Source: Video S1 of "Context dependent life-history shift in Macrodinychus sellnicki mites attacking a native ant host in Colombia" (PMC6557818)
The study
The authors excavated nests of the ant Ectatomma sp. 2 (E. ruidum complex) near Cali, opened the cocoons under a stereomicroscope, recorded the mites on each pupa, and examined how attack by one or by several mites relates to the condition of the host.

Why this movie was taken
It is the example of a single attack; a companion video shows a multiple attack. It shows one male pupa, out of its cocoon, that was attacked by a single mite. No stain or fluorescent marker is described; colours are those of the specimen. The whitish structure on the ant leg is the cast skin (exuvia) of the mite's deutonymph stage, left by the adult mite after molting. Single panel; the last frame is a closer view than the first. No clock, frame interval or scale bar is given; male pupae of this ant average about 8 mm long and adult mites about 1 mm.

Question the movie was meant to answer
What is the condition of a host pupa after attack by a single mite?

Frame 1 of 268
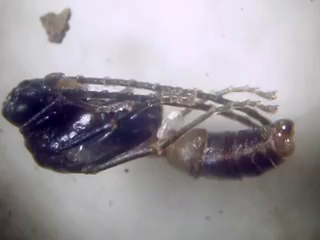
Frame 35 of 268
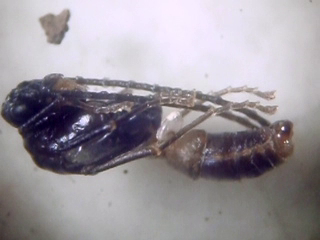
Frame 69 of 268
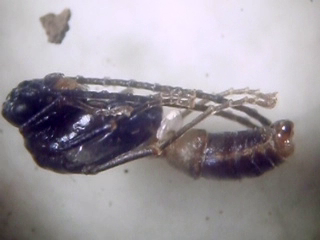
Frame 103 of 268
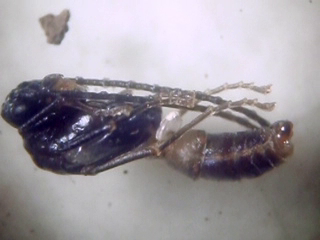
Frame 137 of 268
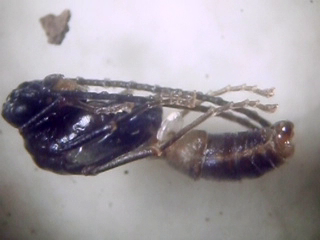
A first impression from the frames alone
A male that carries the cast skin of a finished mite still has separate motor control of several legs. Seen: the two hind legs move at different times (clear difference in tarsal pose between frames 77, 84 and 92), and a probable foreleg dips on its own, while the trunk stays still. The whitish structure that the background identifies as the deutonymph exuvia stays with the nearer hind leg, and the body wall is full and mostly dark. Established: other Macrodinychus species are known to kill the pupa they feed on. Inference: in this host one mite reached adulthood without removing the fluid and fuel needed for late development and muscle work, so the outcome may depend on the number of mites per host and not be fixed for the genus. An unattacked control is missing, and survival to emergence is not shown.

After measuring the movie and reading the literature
Male ant pupa still moves after mite finishes
In one film, one nearly mature male ant twitches at least three legs at different times while one of them carries the cast skin of the mite that fed on it, which is what the authors made the film to show.

What cannot be tested comes first: there is no unattacked male, no second singly attacked animal on film, and no follow-up to emergence. Everything here is one animal in one movie.

A mite of this genus normally empties the ant pupa it grows on. This dark, nearly mature male is alive after one mite has finished with it. Two rear tarsi, assigned to the hind legs, swing by roughly 20 px while thorax, gaster and debris shift by about 2 px. Of 137 frame steps before the zoom, 32 contain leg movement: 7 far hind leg only, 7 near only, 10 foreleg only and 8 shared. Three far-only steps are doubtful because the near tarsus enters the same box, and two shared steps are an object crossing the view. The first reader's frames 77, 84 and 92 are correct and the foreleg movement is confirmed. Against full independence, the two hind legs are partly coupled (correlation 0.47).

The mite's cast skin rides on the nearer hind leg. It shifts about 3.5 px when that leg is raised and under 0.3 px horizontally when only the far leg moves.

The first reader missed a blurred object, probably a tool, passing over the specimen in 13 frames. Near-leg movements tend to fall close to it (8 of 12, p = 0.051) but foreleg movements do not clearly (5 of 13, p = 0.19). One twitch precedes it and others come long after. Some movement may be provoked. It is active either way, but 'separate motor control' should be read as often separately timed twitches.

Seen: movement, a full-looking body, the skin on the leg. Untested: that the mite spared fluid and fuel, and that the ant would emerge.

The source paper states the finding outright. All hosts of solitary mites (44 of 56 parasitized pupae) were alive, several moved, some bore the skin, and this video is the cited example. The Discussion already links outcome to mite number and relative size. Fig. 5 shows the contrasting shrivelled worker; the remaining figures and Fig. S1 add no survival or movement data. Health was judged only by look and movement. A 2026 paper repeats the conclusion; papers on related mites report parasitoids.

So the observation is real and its conclusion is the paper's own headline. What is left is leg timing in one uncontrolled animal. The useful test is whether such males emerge and mate as well as unattacked males of the same stage.

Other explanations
1. Passive motion from camera, stage or air. Against: trunk and debris move about 2 px, and single-leg steps occur. 0.02.
2. Movements provoked by the out-of-focus object. For: 8 of 12 near-leg steps near it (p = 0.051). Against as the sole cause: foreleg p = 0.19; frame 30 comes before; 24 of 32 steps do not touch an object frame; movement at 97-136 and 221-248 is much later. About 0.6 that it contributes; a provoked response still means alive.
3. Dying or failing at emergence. Not excluded. About 0.3.
4. The mite fed mainly on another pupa. Against: immobile feeding stages, attachment before the cocoon is spun, and adults waiting inside it. Not visible in the movie. 0.03.
5. Outcome depends on mite/host size, cocoon or shared history rather than mite number alone. The authors discuss all three; within this host, number tracks outcome only as a correlation. Not tested by this movie.

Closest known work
PMC6557818 (source, opened): same animal, movie and conclusion, with counts (44 single, 12 multiple). Left as new: only the relative timing of legs in one animal.
PMC13004353 (opened at matching passages): 2026 paper restating that solitary M. sellnicki do not kill Ectatomma ruidum sp. 2 whereas groups do; secondary citation.
PMC4956750 (abstract and matching passages): M. multispinosus sucks out and kills its host; other species and outcome.
PMC5639873 (matching passages; abstract): two Macrodinychus species as ectoparasitoids of army-ant pupae; other species and host.

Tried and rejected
Whole-frame drift or zoom as the source; duplicated frames (none exact); tracked maxima as exact amplitudes (tracker slips); linear correlation of exuvia with each tarsus (not decisive); Video S2 as control (no assessable host); thresholding in the close-up (weak for hind legs, trunk boxes also cross); raw far-only count of 7 (cut to 4 for overlap with the near tarsus); object as full cause of movement (p = 0.051 near leg, 0.19 foreleg; the window width was my choice).

